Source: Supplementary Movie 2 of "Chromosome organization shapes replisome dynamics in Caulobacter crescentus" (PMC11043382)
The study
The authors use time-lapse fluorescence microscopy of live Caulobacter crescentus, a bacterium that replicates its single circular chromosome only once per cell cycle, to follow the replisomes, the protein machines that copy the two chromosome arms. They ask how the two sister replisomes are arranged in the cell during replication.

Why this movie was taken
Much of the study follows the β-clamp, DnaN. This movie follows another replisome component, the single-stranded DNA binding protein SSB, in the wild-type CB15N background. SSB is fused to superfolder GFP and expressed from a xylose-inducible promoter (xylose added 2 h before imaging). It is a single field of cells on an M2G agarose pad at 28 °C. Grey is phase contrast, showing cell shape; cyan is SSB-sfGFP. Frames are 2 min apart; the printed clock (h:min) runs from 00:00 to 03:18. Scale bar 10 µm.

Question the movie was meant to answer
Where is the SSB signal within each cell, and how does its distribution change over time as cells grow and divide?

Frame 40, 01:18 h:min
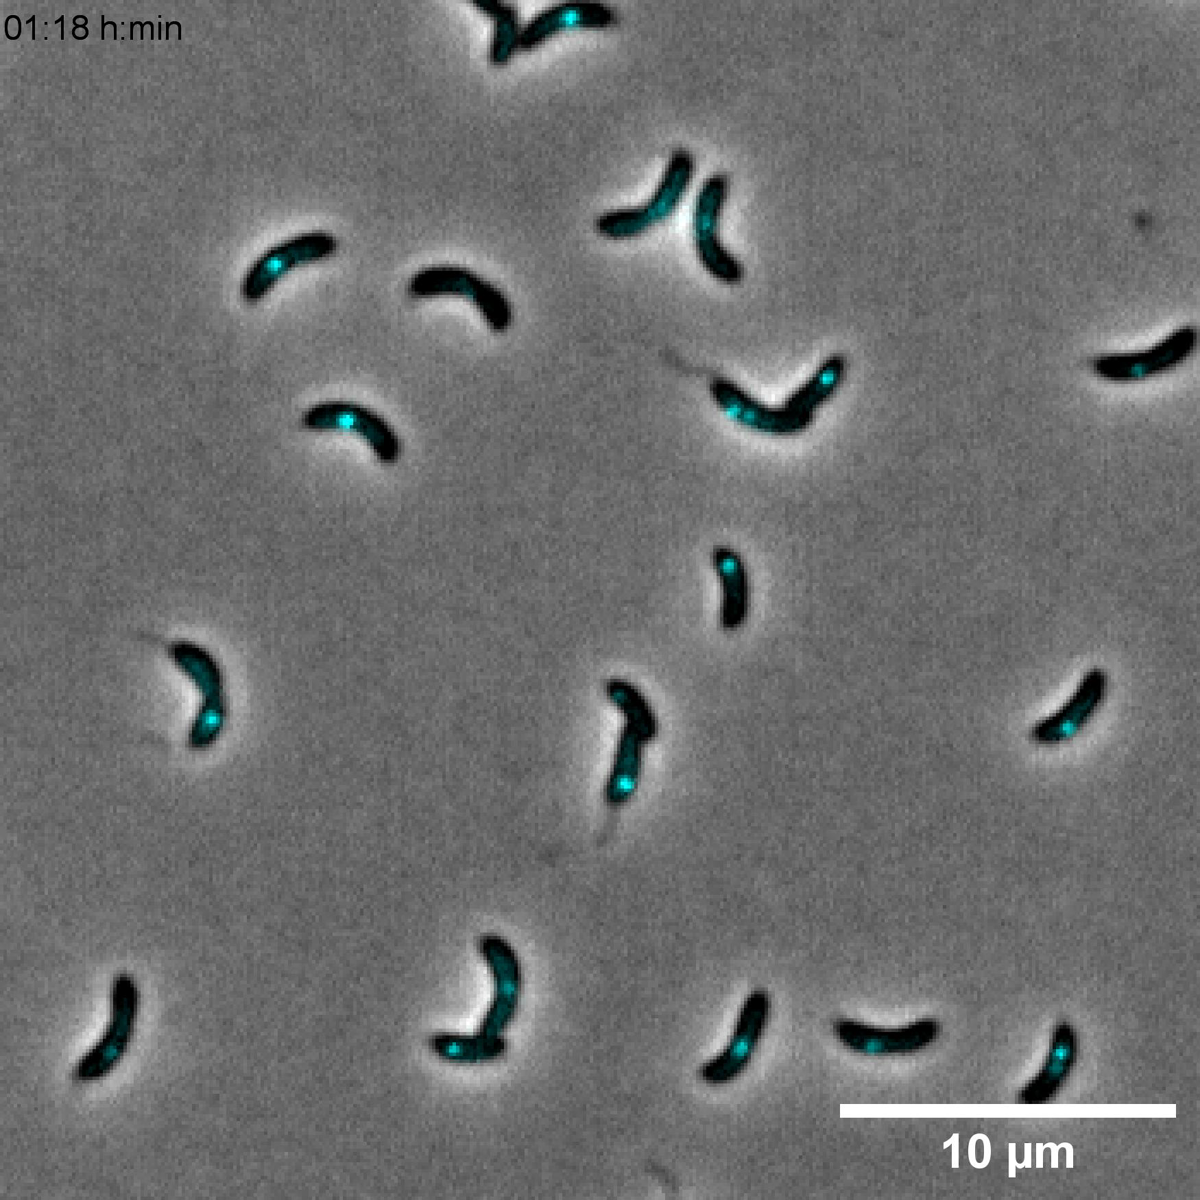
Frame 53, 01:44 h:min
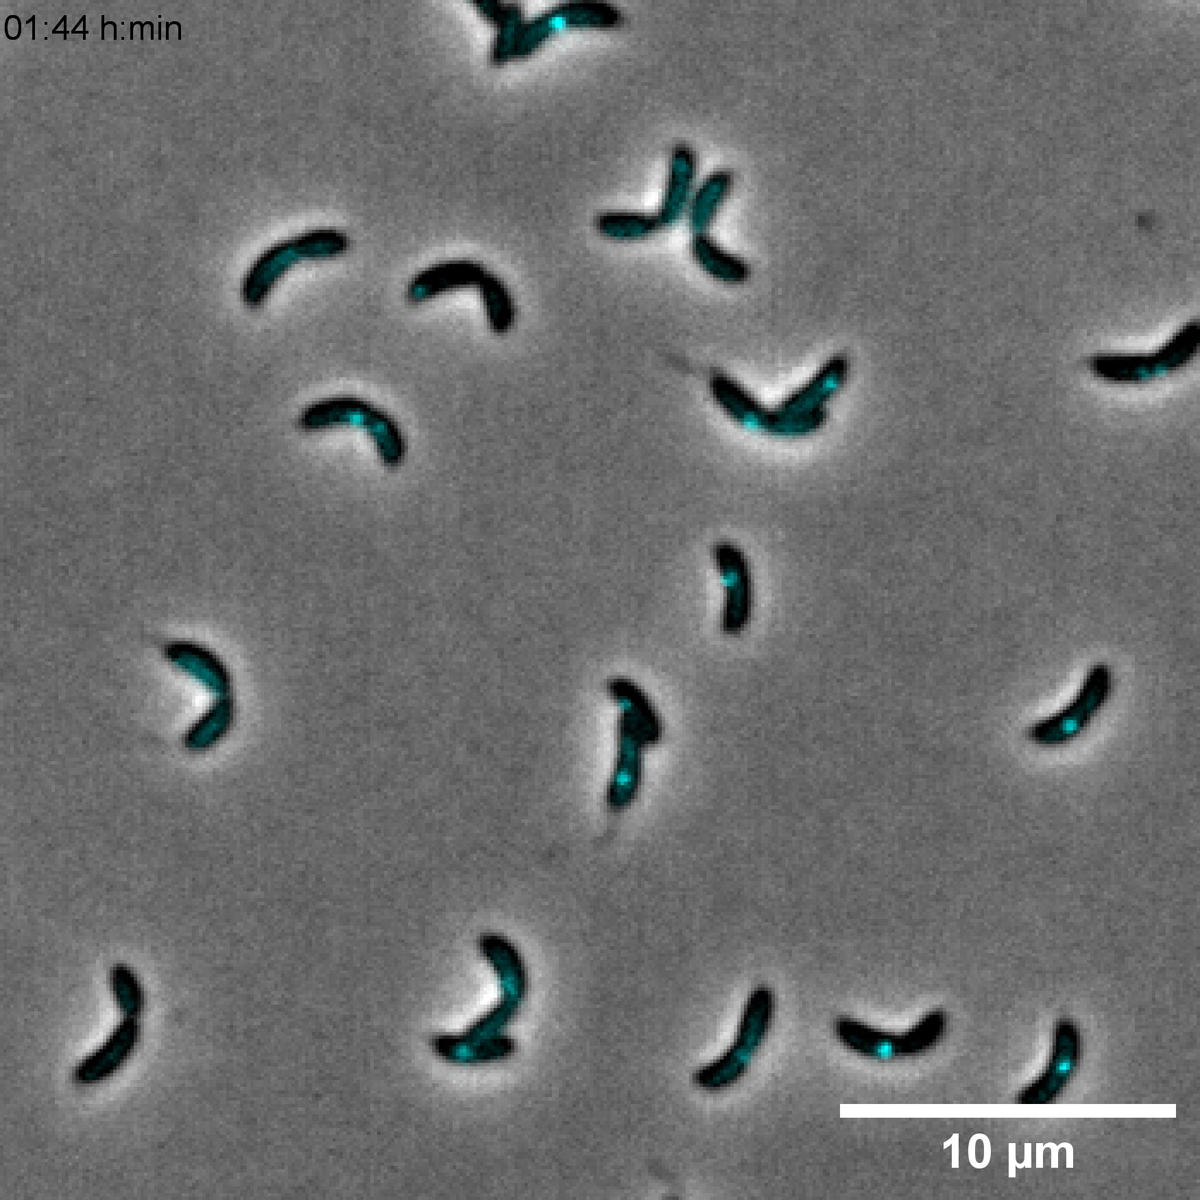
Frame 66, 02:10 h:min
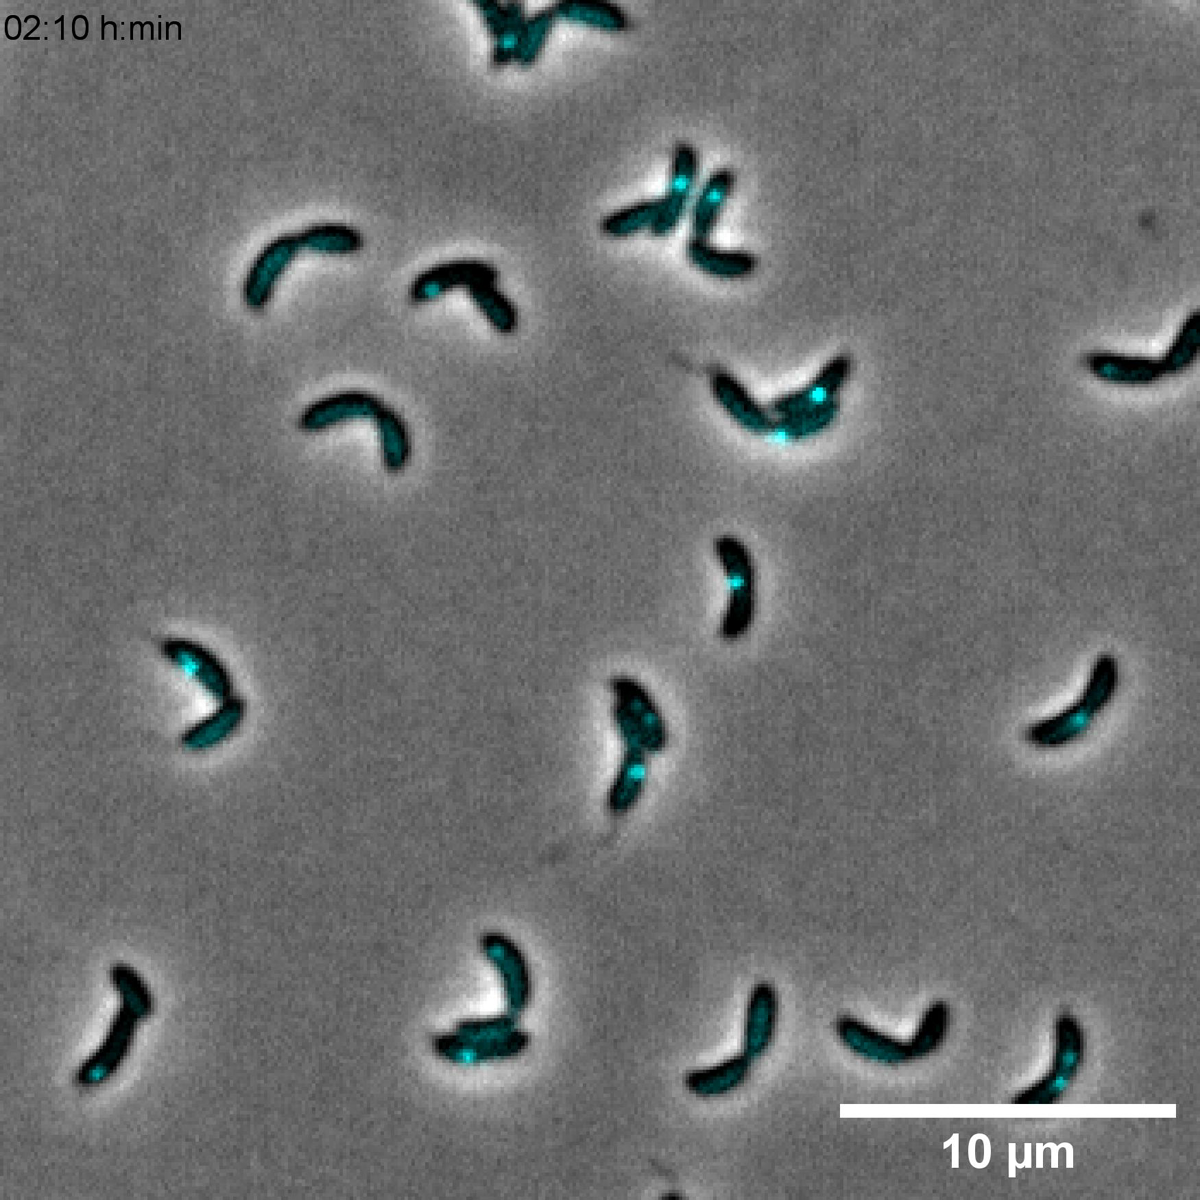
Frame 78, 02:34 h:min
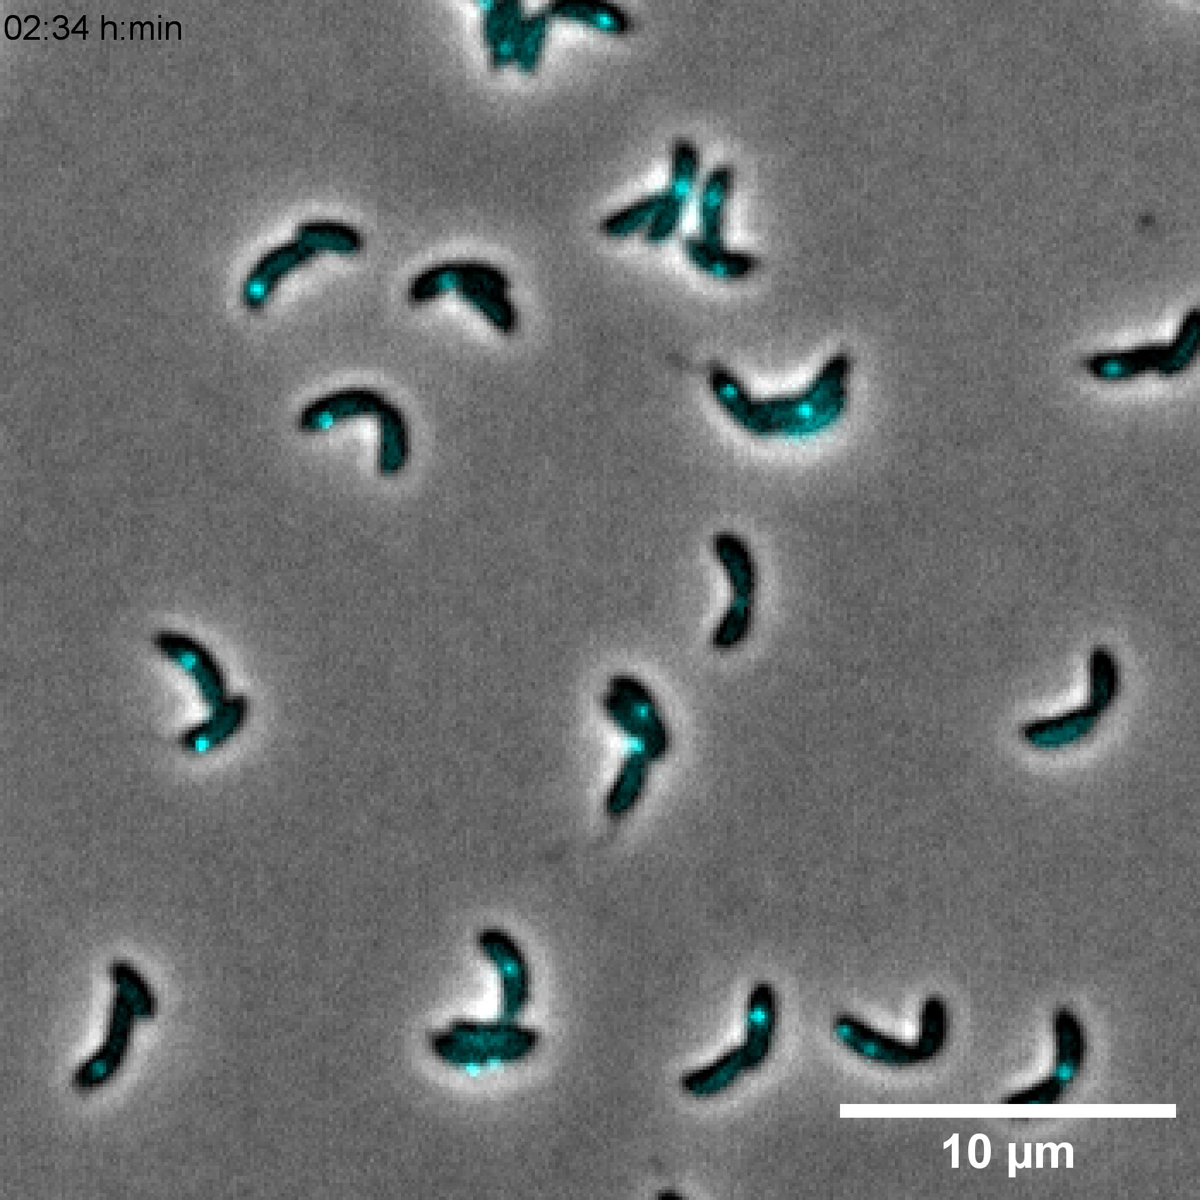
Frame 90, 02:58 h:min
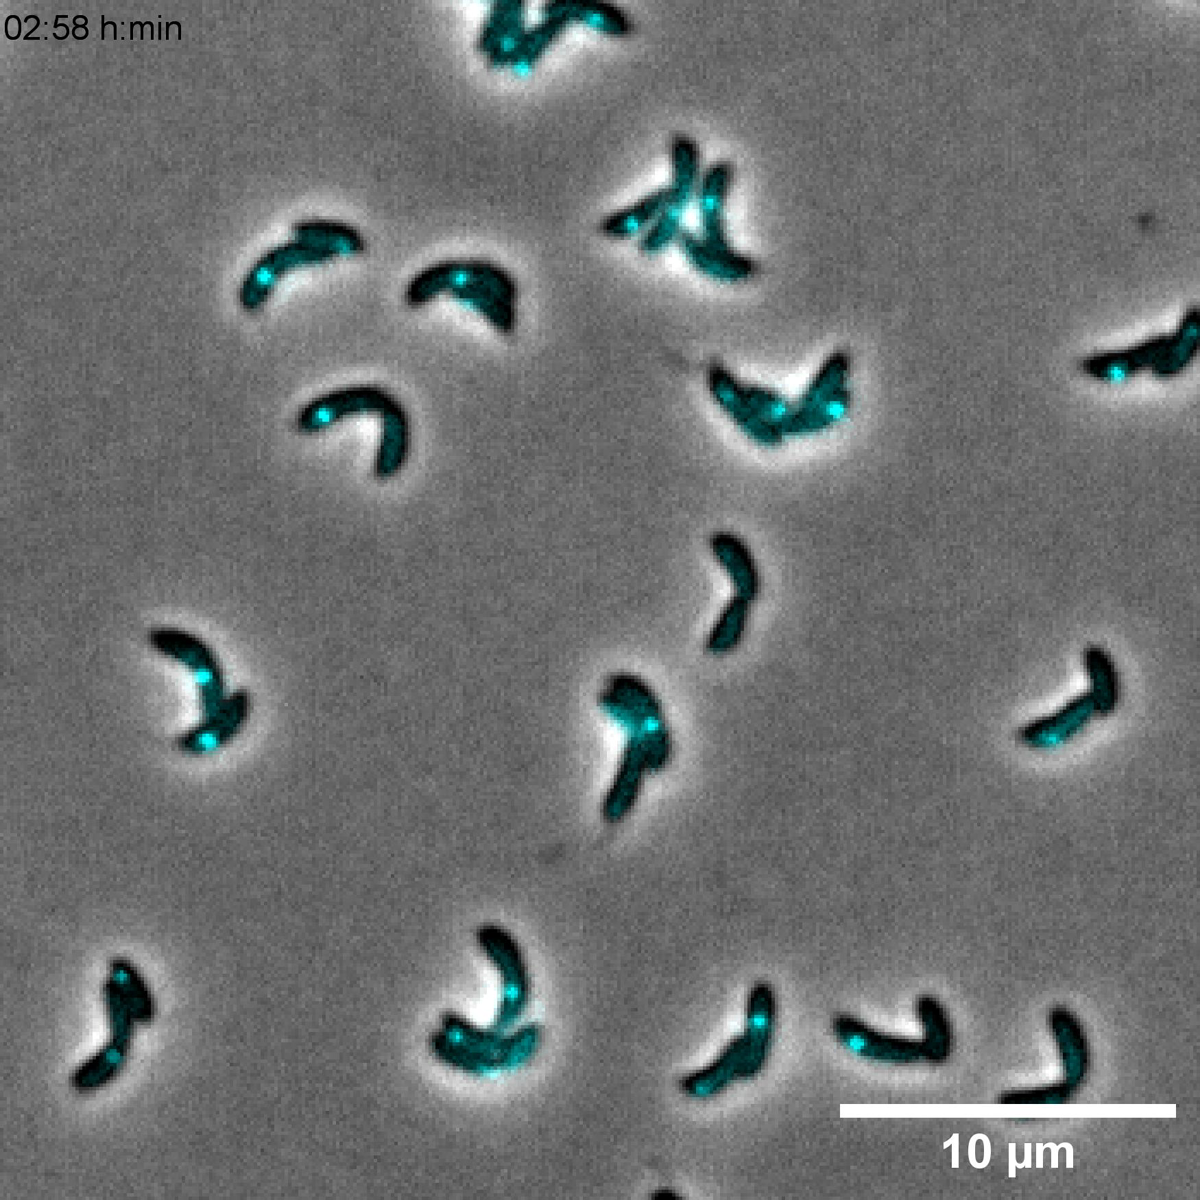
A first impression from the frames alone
A stalked pole starts a new round before the previous round's focus has dispersed. Seen: a bright focus appears at the stalked pole at 02:14 while the older focus near the junction is still present; the older one is gone by 02:20. Before this the stalked half looks nearly empty of SSB while the adjacent body is brighter, so the compartments may already be separate. Known: Caulobacter normally initiates once per cycle and stalked daughters can restart promptly. Inference: initiation in the stalked half may need compartment closure, not completion of copying on the other side, giving briefly overlapping rounds within one dividing cell.

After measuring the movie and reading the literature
One cell restarts copying before old spot fades
In 1 of 19 scored Caulobacter divisions, a new DNA-copying spot lit up at the stalked end 4-6 minutes before the old spot faded, and the signal suggests, without proving, that a wall had already separated the two spots.

Three tests that the claim needs cannot be made here: a diffusion or membrane marker for septum closure, an origin count for initiation, and a terminus label for continued copying. The overlap of two foci is seen; closure and its role are inferred.

The observation itself is real, in one cell. A bright SSB focus appears at the stalked pole at 02:14 (frame 68). The older junction focus remains in frames 68-70 and is gone at 02:20. The polar focus sits where the cell's previous round began about 100 min earlier, persists, and moves inward, as a new round would.

The first reader's description of the preceding state is not right. The stalked half was not empty: at frame 67 its diffuse signal was 48, against 38 in the nascent swarmer half. It fell to 9 only as the polar focus formed, while other cells did not change. Its integrated signal stayed the same (51.9 to 51.0), so the focus probably gathered SSB from its own half. When the junction focus dispersed, the swarmer half brightened and the stalked half did not. In cell D, by contrast, dispersal brightens both halves.

Some measurements weaken this. The swarmer half began to brighten before dispersal, an older daughter overlaps it and brightened too, the stalked diffuse signal was also low at frames 53-56, and the focus lies only about 0.3 um beyond a notch that is unreadable by frame 68. I put closed compartments with a normal restart at about 0.7.

It is rare: 1 of 19 scored divisions here. The other 18 have gaps of roughly 8-30 min, read by eye. Movie 1 (DnaN, wild type) gives 0 of 9 and Movie 5 (SSB, flip1-5) 0 of 6. Closure alone does not predict the overlap: of three divisions whose late focus dispersed only into the swarmer half and whose restart is visible, one overlaps and two restart 10-14 min later.

The text, figures 1, 2 and 5, and the supplement passages read do not report it; the SSB kymographs of Supplementary Fig. 6 could not be viewed. The nearest paper opened (PMC2217572) already has septum closure triggering CtrA loss and a new round in the stalked compartment, but after replication is finished. What is left as new is one example of a focus outlasting apparent closure. SSB cannot say whether it marks copying or leftover single-stranded DNA. Origin, terminus and diffusion markers, scored in many second-cycle stalked cells, would decide.

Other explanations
1. Two rounds inside one continuous cytoplasm: about 0.12. For: closure is inferred, with the weaknesses above. Against: stalked and swarmer pools change separately at frames 68 and 71-75.
2. Junction focus belongs to the older swarmer daughter: about 0.03. Against: it is followed from the stalked half to the junction (frames 18-63), and that daughter has its own focus throughout.
3. Polar focus is not initiation (transient SSB patch or repair): about 0.07. Against: persistence and inward movement to frame 100. No ori label.
4. Display scaling, drift or bleed-through explains it: about 0.02. Against: field mean unchanged across frames 67-68.
5. Other: about 0.06.
Sub-question within the best explanation: is the lingering junction SSB active copying or leftover single-stranded DNA (repair, unlinking)? Cannot be told apart; I put leftover at about half or more. The focus crosses about 0.5 um to the swarmer side at frames 63-64, 14 min before it goes.
Possible contributor, not testable here: xylose-induced extra SSB-sfGFP altering timing; DnaN cells showed 0 of 9 overlaps, but 0 of 9 is too few to differ from 1 of 19.

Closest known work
Nearest opened: PMC2217572, stalked-cell cycle model and review. Same: full Z-ring constriction separates compartments (compartmentation lasts about 20 min), DivK~P accumulates in the stalked one, CtrA is degraded and a new round starts. Differs: replication is finished and methylated before closure. Left as new: one cell in which a replisome-component focus outlasts apparent closure and coexists with the next round's focus.
PMC5293282 (opened at keyword passages): DnaN time-lapse in E. coli; re-initiation often precedes division (about 45%), after a focus-free interval. Differs in organism and in having no coexistence in the passage read.
PMC7188993 (not opened): ZapT links terminus and Z-ring in Caulobacter.
PMC2714070, PMC8865702 (not opened): models of the same controls.
Experimental papers on Caulobacter compartment formation and on replication-division coordination, recalled from memory, were not returned by title search; leads only.

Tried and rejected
First crops missed or misplaced the cells; one script failed on a library argument. Display scaling and neighbour-focus explanations tested and rejected. Searched every dividing cell I could follow in the main movie for another overlap: none in 18. Movies 1 and 5: 0 of 9 and 0 of 6. Intervals were read by eye from strips (error 1-2 frames, more in crowded cells such as B, N and M), without a blind second reading. Movies 3, 4, 6, 7 and 8 not opened. Second-cycle stalked divisions, the class in which the overlap occurred, are few.

